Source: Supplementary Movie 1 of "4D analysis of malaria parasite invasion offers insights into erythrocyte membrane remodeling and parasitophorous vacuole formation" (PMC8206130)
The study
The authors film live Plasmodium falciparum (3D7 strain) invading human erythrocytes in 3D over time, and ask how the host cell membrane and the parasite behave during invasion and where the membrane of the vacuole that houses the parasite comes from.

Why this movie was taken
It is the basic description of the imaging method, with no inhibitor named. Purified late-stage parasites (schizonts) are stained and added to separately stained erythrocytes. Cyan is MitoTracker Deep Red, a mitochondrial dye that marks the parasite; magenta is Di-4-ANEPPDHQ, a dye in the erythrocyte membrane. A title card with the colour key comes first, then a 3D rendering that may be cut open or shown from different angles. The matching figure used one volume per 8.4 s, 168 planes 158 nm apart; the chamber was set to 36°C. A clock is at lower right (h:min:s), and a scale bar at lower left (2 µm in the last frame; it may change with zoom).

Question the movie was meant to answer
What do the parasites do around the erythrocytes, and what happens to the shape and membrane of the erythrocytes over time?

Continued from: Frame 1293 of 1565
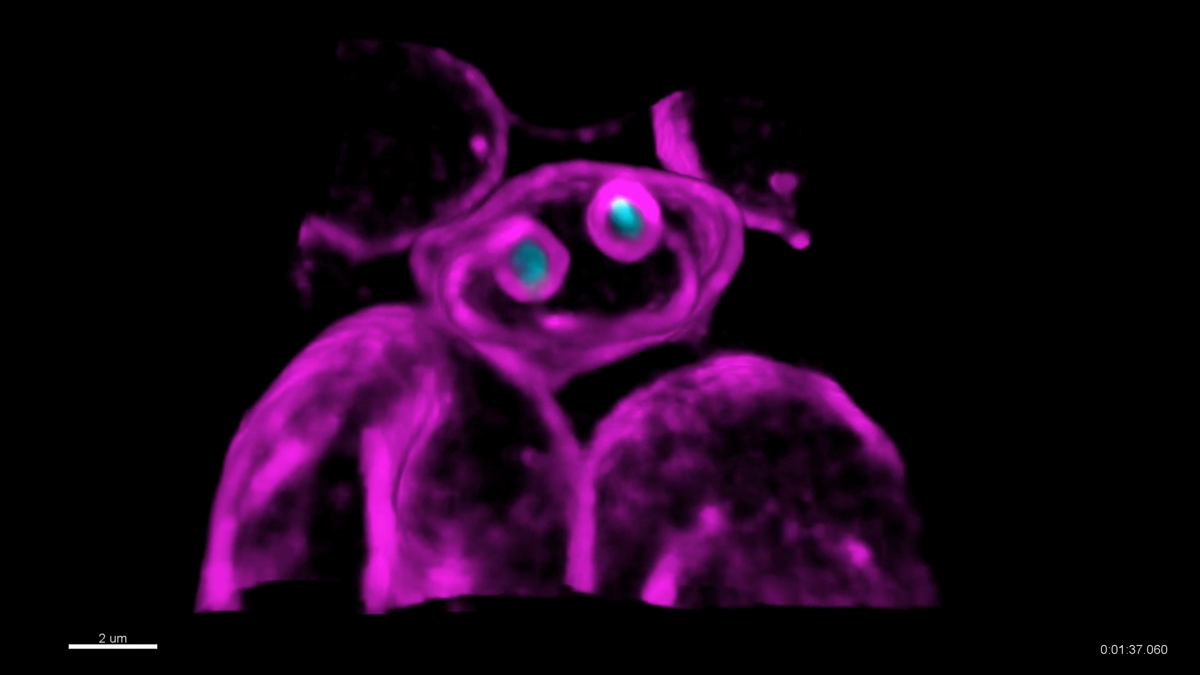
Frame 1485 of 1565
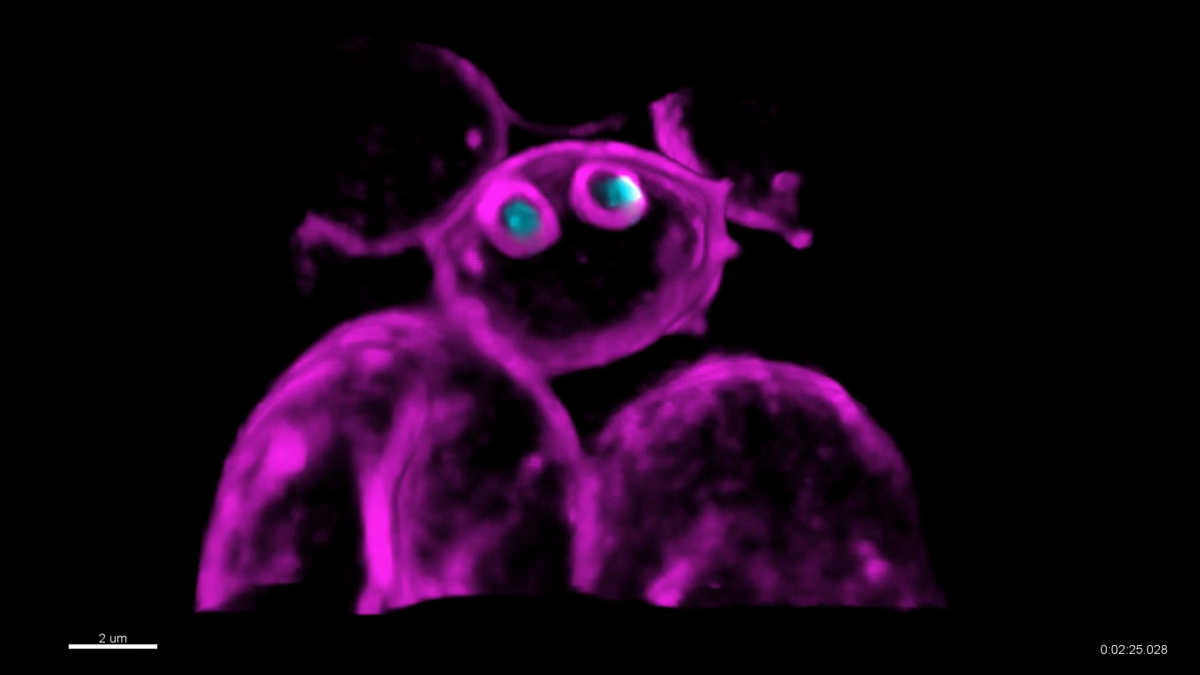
The doubly infected erythrocyte is now turning into an echinocyte. A small corner on its free margin sharpens into a spike by about 1:46, a second point stands out by 1:49–1:52, and a third by 2:07; about three remain at 2:25. Spiking thus began about a minute and a quarter to a minute and a half after entry, somewhat sooner than in the first infected cell. The neighbours stay smooth, so a second experiment supports a local response, probably to rhoptry material inserted into this host's membrane, though nothing here reports secretion.

The host also rounds up, from about 7.5 × 5 µm to 6.8 × 5.3 µm, while the inner PKH26 loop breaks into fading patches, as expected if its concavity is relaxing. The section plane itself stays put, since the neighbours' cut edges do not move, but the host may be turning through it.

Both vacuoles keep closed PKH26 rims while moving toward one host face. They touch repeatedly between about 2:04 and 2:17 and separate again by 2:20 without fusing, which favours independent, sealed compartments. MitoTracker shifts within each rim, so the parasites are probably rotating; the brief dimming of one at 1:52 reverses and is not lost potential.

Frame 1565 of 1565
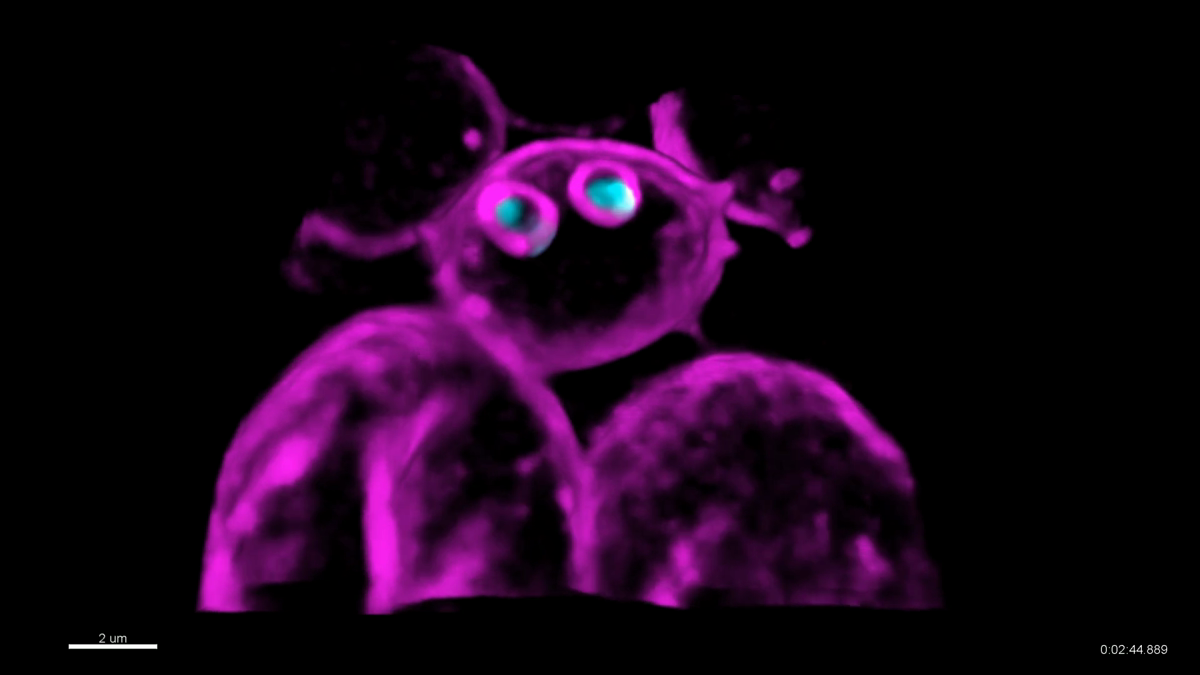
The doubly infected erythrocyte has reached an early echinocyte state and largely holds it: the same three or so projections persist along its free margin, its body rounds no further, and the neighbours stay smooth. The projection nearest a neighbour thins into a fine point or thread that almost reaches that cell by 2:45. It could be a drawn-out spicule or a membrane tether, but one time point cannot decide.

Both vacuoles stay about 2 µm apart with bright, closed PKH26 rims, further supporting sealed compartments lined largely by host lipid. The parasites inside remain active. MitoTracker changes place from volume to volume, and one vacuole repeatedly turns angular or bulges at the side facing the cell interior, where MitoTracker presses against its rim, then rounds again. This fits a merozoite spinning inside its sealed vacuole and pushing on a pliable wall; the section plane is fixed, but the parasite turning or drifting through it may exaggerate the change, and passive jostling is not excluded.

MitoTracker persists in both parasites, with no lasting sign of mitochondrial loss. The movie ends before the erythrocyte recovers, so whether its spiking reverses stays open.

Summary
*P. falciparum* merozoites leave a schizont, grip an erythrocyte and push into its flexible membrane, which lines their new compartment. In the first experiment the schizont was still compact at 3:57 and had broken up by 4:21. By 4:54 one merozoite was denting an erythrocyte's flank; at 5:02 the host lip curled over it, and by 5:11 it sat in a membrane-lined pocket. By 5:37 it was almost fully inside, and by 6:15 no neck was visible. The host was spiky by 7:38 and still so at 11:47. In the second experiment (new clock) two merozoites entered one erythrocyte at about 17–20 s and 25–29 s. Nearly closed PKH26 rings surrounded both by about 1:13, the first spike appeared by 1:46, and both vacuoles persisted to 2:45. That clock advances about 1.0 s per displayed volume, against a stated 1.4 s, so its times may be underestimates.

From other work, adhesins, a tight junction and parasite actomyosin drive entry, and rhoptry discharge probably triggers spiking (PMC4344246, PMC8184214). None of these was labelled. Neighbouring erythrocytes stayed smooth.

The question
The movie answers the descriptive question clearly for three entries into two erythrocytes. Parasites egress, contact several host cells, and a few enter. The host dents and wraps (frames 429–481), forms a pocket (525), encloses the parasite (665) and later becomes an echinocyte (765–813). Frames 1101–1565 repeat entry, enclosure and spiking with a second dye; there a sharp kink of the dimple about a second before the first entry was the only strong deformation.

The origin of the vacuole membrane is answered only partly. Both dyes line the compartment, so host lipid probably contributes substantially, but unlabelled parasite lipid would be invisible and dye could transfer. Sealing is inferred from shape, and recovery from spiking is not shown.

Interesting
1. Two merozoites entered the same concave face within about ten seconds of each other (frame 1101). The dimple may offer spare, easily bent membrane, or the first arrival may have favoured the second. The event is clear, but any preference is a guess from one cell. Map entry sites across many erythrocytes, including osmotically swollen ones, against random contact.

2. Enclosed parasites still move: MitoTracker shifts within each rim and one vacuole repeatedly bulges where it presses (1485–1565), which fits spinning inside a sealed vacuole. I am fairly sure of the movement, because the section plane stays fixed, but less sure that a parasite motor drives it. Track uncut volumes with an apical marker, adding cytochalasin D after entry.

3. Spiking lagged entry by about 1.3–2.5 minutes in both hosts and spared their neighbours. Because blocked merozoites can also make a host spiky without entering, the trigger is probably rhoptry material put into that cell, with shape change following slowly. Calcium is a weaker candidate, since chelating it in the host did not stop spiking (PMC4344246). I am fairly sure of the delay, but only two cells were followed. Label rhoptry lipid or protein and measure host surface area and volume from contact to first spike.

